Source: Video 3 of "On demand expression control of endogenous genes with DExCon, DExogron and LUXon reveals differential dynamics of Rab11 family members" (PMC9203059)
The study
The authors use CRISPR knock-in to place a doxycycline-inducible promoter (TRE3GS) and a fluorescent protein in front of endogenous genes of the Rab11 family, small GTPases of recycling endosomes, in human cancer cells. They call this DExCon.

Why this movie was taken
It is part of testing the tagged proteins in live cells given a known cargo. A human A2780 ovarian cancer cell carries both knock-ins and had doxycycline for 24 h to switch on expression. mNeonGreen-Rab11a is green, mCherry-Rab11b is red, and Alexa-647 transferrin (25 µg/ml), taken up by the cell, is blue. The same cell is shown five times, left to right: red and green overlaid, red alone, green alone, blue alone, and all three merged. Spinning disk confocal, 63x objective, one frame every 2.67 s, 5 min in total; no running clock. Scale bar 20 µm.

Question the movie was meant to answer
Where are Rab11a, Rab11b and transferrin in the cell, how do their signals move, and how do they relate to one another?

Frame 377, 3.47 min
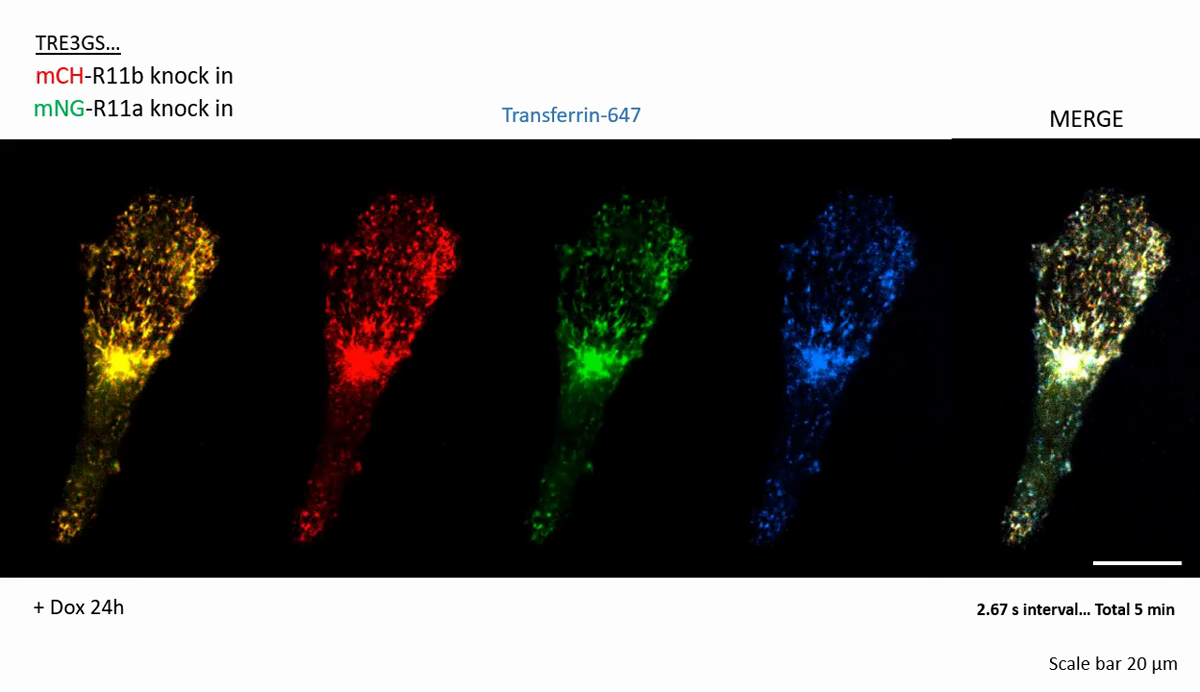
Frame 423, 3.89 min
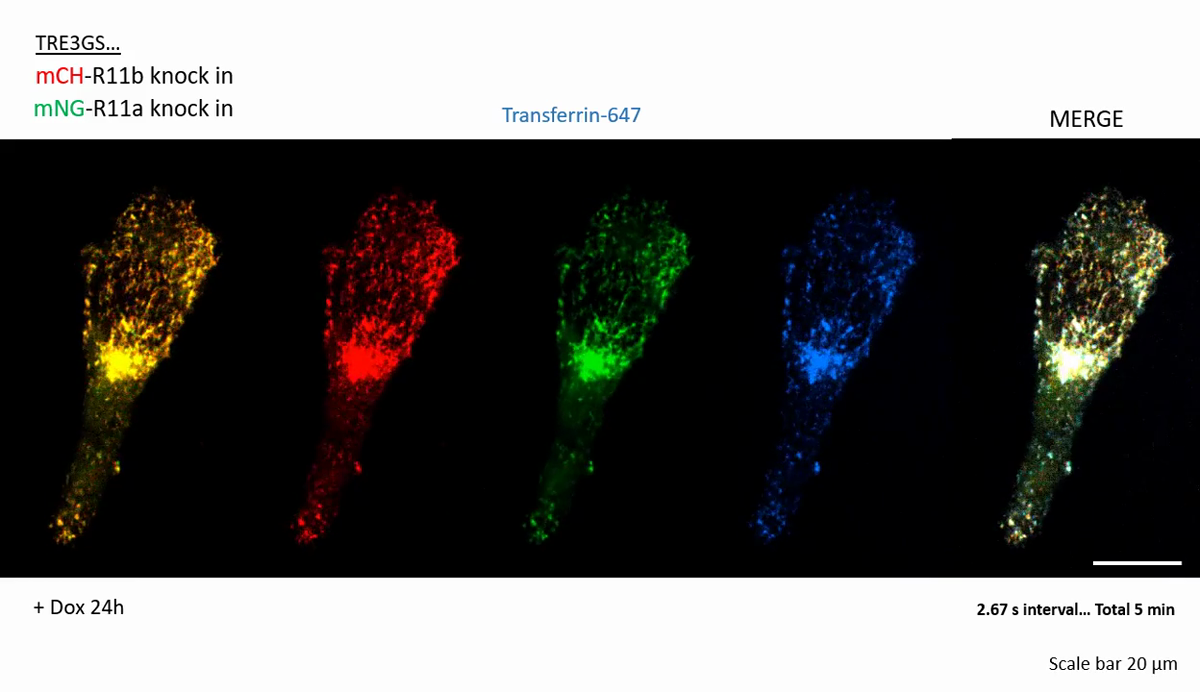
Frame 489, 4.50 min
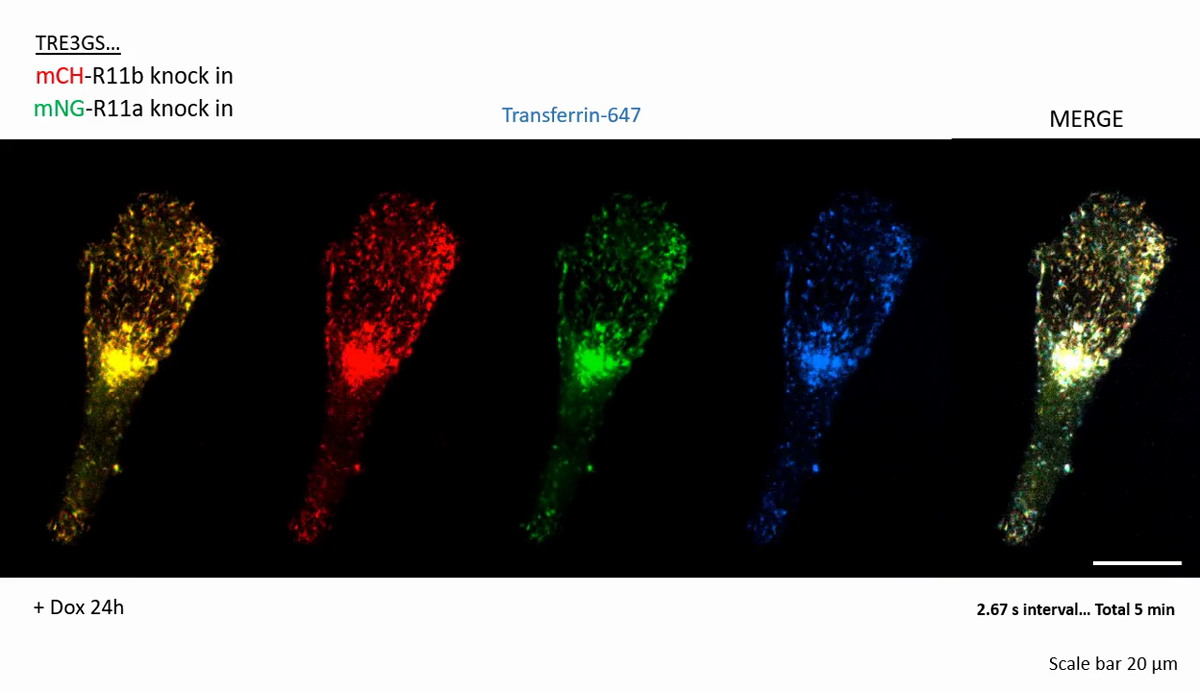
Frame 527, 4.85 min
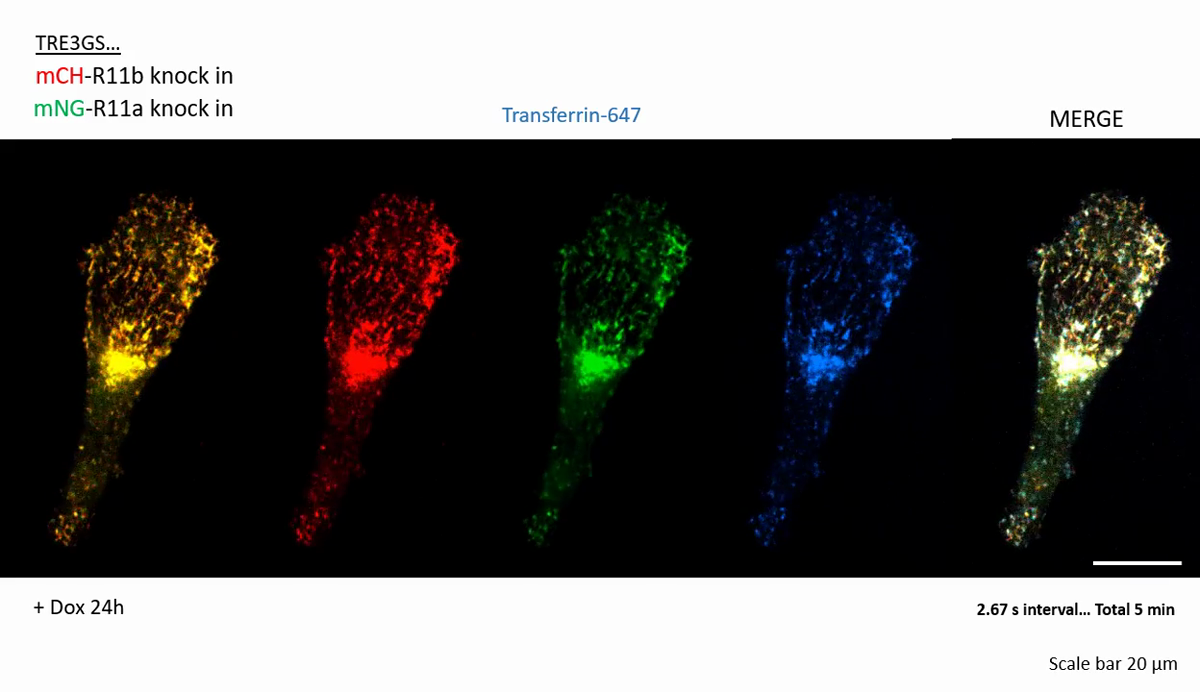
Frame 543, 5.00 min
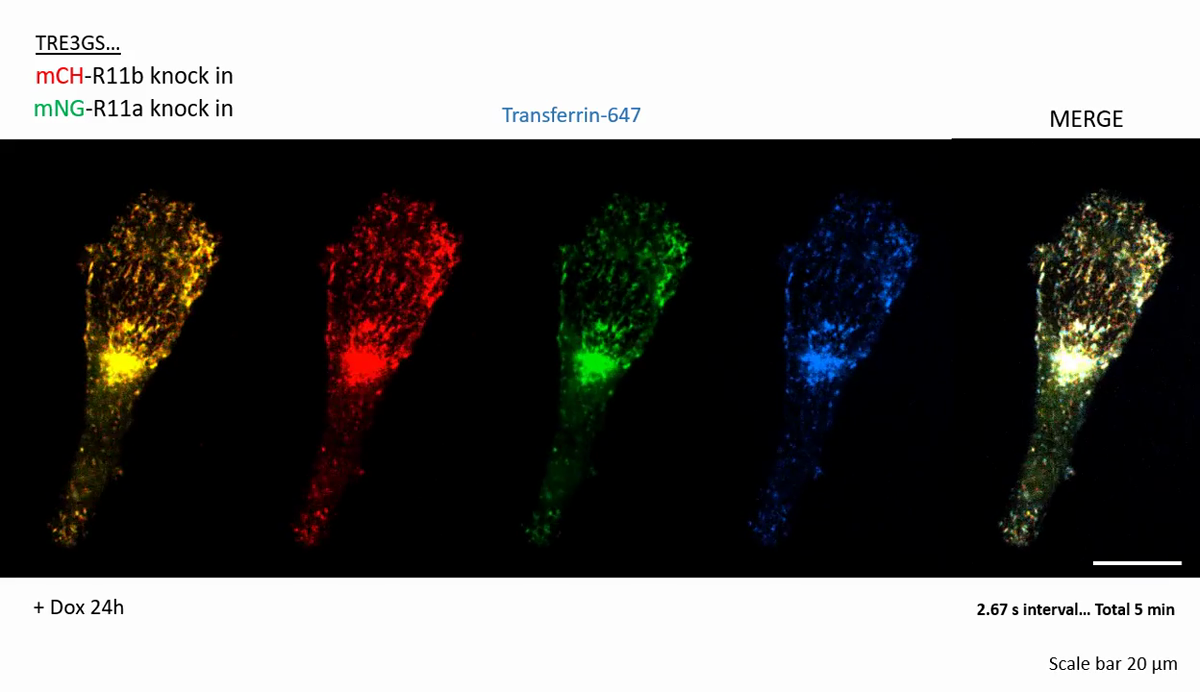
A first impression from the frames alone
A carrier held for minutes at the tail edge suddenly runs toward the core. Seen: the spot stays almost fixed for about four minutes. Soon after 4.50 min it stretches along the margin, with all three signals, and its old place is left with only faint puncta. The notes put the run at about 5 µm over two images, roughly 0.9 µm/s. Established: this is microtubule-motor speed, and myosin-Vb is reported to tether peripheral recycling endosomes (PMC2533098). Inference: a tether was released, or the motor balance switched from held to moving. It is the only run in the movie whose direction and cargo are both readable, but it is one event.

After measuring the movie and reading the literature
Parked recycling carrier departs the tail edge
In one cell, one bright recycling spot carrying transferrin and two Rab11 proteins sat at the tail edge for about four minutes and then left along the edge toward the cell centre at motor-like speed; what had held it and what moved it were not tested.

What cannot be answered comes first: this movie has no microtubule, actin or motor label in the cell and no inhibitor, so neither the cause of the hold nor the motor was tested. The count is one event in one cell.

Recycling endosomes carry transferrin and its receptor back to the surface; some run along microtubules and others linger near the edge. The reader reported one that did both. That observation holds. A bright site with Rab11a, Rab11b and transferrin is at the tail margin from the first image. It starts as two or three puncta, is one dominant spot by about 0.75 min, and stays within about half a micrometre (SD) until about 4.5 min. It blurs midway, so unbroken identity is likely rather than certain.

The departure is the best evidence. In one image red is stretched over the old position, blue is further on and green further still. I tested away from the event whether the colours were recorded in that order: green resembles the next red image more than the previous one in 117 of 117 images, and the blue comparisons agree (102 and 86 of 117). The three colours are therefore three time points of one departure. A separate passing carrier is very unlikely. About 90% of red, 98% of green and 80% of transferrin signal left the site, while the tail did not shift.

The later run is less secure. Ordered positions give 7-10 um, mostly at 0.7-1.6 um/s, ending well short of the core. But after the first image the mover is no brighter than the brightest puncta that used this stretch earlier, and it fades, so a change of identity or shedding is not excluded.

The interpretation is partly supported. A microtubule motor is a sound inference from speed and length; dynein is likely, with track polarity unknown. A myosin-Vb tether is a published model for such compartments, but waiting for a motor or a track fits equally well.

No matching event was found in 0 of 3 other movies, although none imaged transferrin. One red-only margin spot in Video 4 left after at least two minutes, a partial analogue. A possible second run on the same margin of this cell was not confirmed in all channels.

The paper's figure of this cell draws its kymograph line down the midline and misses the event. Stalled or tethered Rab11 states and dynein-driven inward endosome runs are already in print. This is a clear example of known stop-and-go behaviour, useful as a prompt for counting such events, not a new mechanism.

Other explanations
(1) The held spot left focus or fused and another carrier passed (the reader's refuting case). Against: red overlaps the held place while blue and green are further on in the same image, in the confirmed recording order; no red or green punctum of comparable brightness was on the path in the ten images before (maxima 74 and 38, against 214 and 114 in image 115). For: transferrin puncta up to 131 were already on the path. About 4% for the departure, 15% for a swap of identity later in the run.
(2) Fission, a parent staying and a daughter running as drawn in PMC2533098. Against: only 10/2/19% of net signal stays. For: more transferrin than Rab stays, and the mover fades, so shedding along the way is open (smear, focus and display clipping also fit). About 20%.
(3) No tether: it rested until a motor or track arrived. Not distinguishable here. About 50%.
(4) Tail retraction or recoil. Against: shift 0.1 px or less; the faint margin bump stays. About 3%.
(5) Display or registration artefact. Against: colours coincide at rest, cadence is regular, channel order confirmed. About 1%.
(6) Exocytosis at the site. Against: both Rabs and transferrin are displaced together in image 115. About 1%.

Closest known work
Nearest: PMC2533098 (opened): myosin-Vb as a dynamic tether of Rab11a-positive peripheral compartments against inward motors, with occasional release or fission. Same: peripheral hold, inward departure, Rab11a and transferrin. Differs: HeLa, myosin-Vb perturbed, 1-min time-lapse, a daughter leaving in the drawn model.
PMC6946661 (opened): Rab11A foci in A549 with stalled or tethered states, merging and splitting; actin loss lowers arrest, nocodazole raises it. Differs: no minutes-long tail-edge dwell or transferrin in the passages read.
PMC3167862 (opened): Rab5 endosomes alternate rests and runs. Differs: early endosomes.
PMC4571095 (opened): Rab11/exocyst tethering of transferrin vesicles before fusion. Differs: exocytosis is the outcome studied.
PMC6328864 (abstract only).
Left as new: only one well-timed example with both endogenously tagged Rab11a and Rab11b plus transferrin at a tail edge.

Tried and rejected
Drift, splice and repeated-frame checks did not explain the run. A waiting second carrier was sought on the path. Channel order was tested away from the event and confirmed.
Against my reading: brightness alone does not identify the mover after image 115; the image-8 streak was not confirmed in green, so I withdraw my first draft's claim that it is a three-channel run that refutes 'only readable run'; 'almost whole' is narrowed because about a fifth of the transferrin stays and the mover fades.
The detector's first version gave no output. With hold 30 it did not list the tail event in green, and other Video 3 hits lay in crowded regions and could not be followed. Bleaching (end/start 0.98 red, 0.92 green, 0.78 transferrin) cannot give a one-image loss. Conservation of signal could not be tested on processed, near-saturated display data.

